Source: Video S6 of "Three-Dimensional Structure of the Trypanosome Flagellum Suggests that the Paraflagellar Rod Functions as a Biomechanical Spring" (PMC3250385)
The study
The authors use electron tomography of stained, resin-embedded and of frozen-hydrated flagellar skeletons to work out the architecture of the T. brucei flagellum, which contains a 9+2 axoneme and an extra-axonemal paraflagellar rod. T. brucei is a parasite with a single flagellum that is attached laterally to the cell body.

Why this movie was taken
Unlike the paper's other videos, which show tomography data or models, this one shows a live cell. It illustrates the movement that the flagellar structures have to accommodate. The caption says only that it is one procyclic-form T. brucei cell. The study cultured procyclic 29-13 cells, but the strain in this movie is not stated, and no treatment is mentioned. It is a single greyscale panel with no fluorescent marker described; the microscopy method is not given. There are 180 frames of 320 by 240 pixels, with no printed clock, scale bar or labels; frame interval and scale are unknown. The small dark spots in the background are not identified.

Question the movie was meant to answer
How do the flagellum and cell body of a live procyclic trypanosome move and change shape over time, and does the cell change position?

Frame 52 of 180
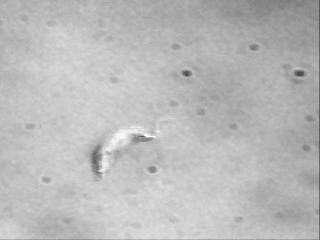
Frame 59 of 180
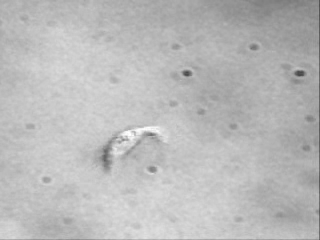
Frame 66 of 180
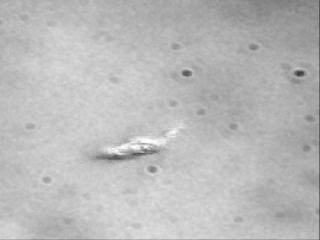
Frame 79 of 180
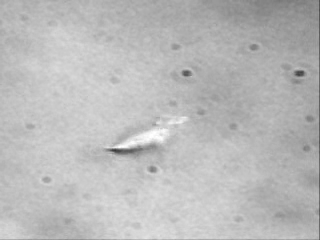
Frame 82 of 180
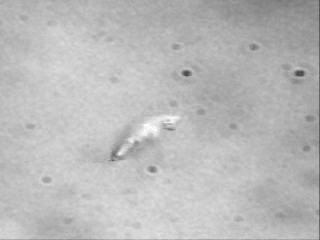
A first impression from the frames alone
The arch and the bow are not mirror images, so rigid rolling alone cannot explain the slow cycle. Seen: in the arched poses (57, 87, 128) the bend is deep, lies around the middle and rear, and leaves the posterior almost perpendicular to the front. In the opposite bow (72, 108, 154) the rear forms a shallow, sharply tapered curve, and strong bending sits mainly toward the anterior. Established geometry: any rigid shape, planar or helical, turned half a turn about an axis lying in the image plane must project as its own mirror image. Inference: the body must change shape during the roll, the roll axis must be tilted to the focal plane, or both. For example, flagellar forces or contact with a nearby surface could flex the body in step with roll phase. The notes treated rolling of a nearly fixed curve as the main cause, and this asymmetry limits that reading.

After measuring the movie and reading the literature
Rolling trypanosome's rear bends more one way
In the one trypanosome filmed, the outline nearly mirrors itself each half roll, but the rear bends about 10 degrees more one way than the other, in four of four slow cycles by the main measurement and three of four by every check; the cause could not be settled from one view.

First, what could not be tested: with one focal plane, one cell, and no scale or clock, the cause of the asymmetry is open. Three-dimensional imaging, a comparison near and far from glass, and clean beat averaging are all missing.

The cell swims flagellum-first while its body passes from a deep arch to a shallow opposite bow and back. The first reader saw that the poses are not mirror images and argued that rigid rolling alone cannot explain them. The geometry is sound: a rigid shape rolling about an axis in the image plane must bend equally far both ways over a full roll, whatever its speed.

The rear does not. It turns +29 to +47 degrees in arches but only -15 to -19 in bows, in four of four cycles. The non-mirror part is 7-16 degrees against a mirror part of 23-31. Turning the frames upside down reverses the sign, and a rendered rigid roller, even with a fast beat, gives about 2 degrees. Some checks weaken it: dropping the blurred frames 120-130 halves the value in cycles 3 and 4, and cycle 1 falls to 2.0 or 0.9 under two other definitions. Three of four cycles survive every check. The front half is near mirror-symmetric in three of four, and the 'almost perpendicular' arch is overstated.

Rolling still explains most of the cycle. Rear sharpness and body texture follow loops of constant sense in four of four cycles, and a rigid untilted curve with free roll phase describes about 91% of heading variance.

On the remainder the evidence is split. Allowing tilt did not improve the fit with slow yaw (5.58 degrees either way), while a constant in-plane bend lowered it to 5.08 and reproduced the unequal turns. That leans towards a small bend held in the laboratory frame, but the gain is slight and uses more parameters. Against it, a fit with free yaw preferred a tilt of -32 degrees, and the rear tip sharpens once per roll rather than twice, as a tilted cell might. Rendered tilts of one sign reproduce the rear asymmetry, but also a front asymmetry that this cell lacks.

The source paper mentions auger-like motion and does not analyse this movie; its five main figures and S1 are structural. Wheeler 2017 (PMC5308837) already describes a rolling helical procyclic body distorted by its flagellum. What is left is a modest rear asymmetry in one cell. The reader's 'shape change, tilt, or both' stands; it should be read as a small correction to mostly rigid-looking rolling.

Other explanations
1. Tilted roll axis with no flexing. Evidence for and against above; three constant- or slow-yaw fits go against it, one free-yaw fit and the focus pattern go for it. About 0.3 as the main cause.
2. Tracing, blur or shading bias. For: values depend on threshold and segment, cycle 1 can fall to 0.9, and removing the blurred frames 120-130 halves cycles 3-4. Against: upside-down frames reverse the sign, and the rendered null stays near 2 deg. Flipping rules out a directional fault in the tracer, not optical shading or blur. About 0.15 as the whole cause.
3. Undersampled flagellar beats. For: length and front angle fluctuate every 2.5-2.9 frames, close to the sampling limit. Against: an added beat of 2.7 frames in the rendered roller gave only 2.2 deg. About 0.05.
4. In-plane bending without rolling. Against: constant-sense loops in 4 of 4 cycles. About 0.05.
5. Reversed-beat tumbling with a locked bend of about 90 deg (PMC6737910). Against: the cell advances flagellum end first (x 90 to 221 px) and the bend reverses repeatedly. About 0.03.

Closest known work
Nearest: PMC5308837 (Wheeler 2017; opened). Procyclic cells rotate while swimming; a fitted model gives a helical effective shape 'distorted by flagellum movement', and the author says the model does not capture all cell movement. Same: rolling non-planar body, continuously deformed. Differs: in the passages read, opposite half-rolls are not compared, and its rotation term is a sinusoid.
PMC6737910 (opened): forward-swimming procyclic cells rotate about the long axis; tumbling cells have a mid-body bend of about 90 deg. Differs: no half-roll symmetry test in the passages read.
PMC3499580 (opened): bloodstream cells rotate along a helical path; 60-degree steps of a reconstructed body match the images well. Differs: stage; no half-turn asymmetry in the passages read.
PMC12136433 (opened): simulated bloodstream cell deformed by its beat. Differs: no half-roll comparison in the passages read.
PMC3116898 (opened): bent against straight cells linked to directionality and possibly stiffness. Differs: no roll-phase analysis in the passages read.
Left as new: only the roughly 10 deg rear asymmetry between half-rolls, in one cell.

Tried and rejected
First tracer cut corners in arches, replaced. First rigid fits were poorly constrained (the -1199 deg tilt is an unused parameter), so bounds and monotonic roll were added. Tilt was then scanned and compared head to head with a constant bend. A fully deforming 3D cell was not fitted: one view cannot separate it from tilt. Interlacing is suspected (row-alternation energy in the cell 2.64, columns 1.31; background 0.58 and 0.51) and was not corrected. My earlier statement that the asymmetry was robust in all cycles is narrowed, because cycle 1 fails two of the added checks.

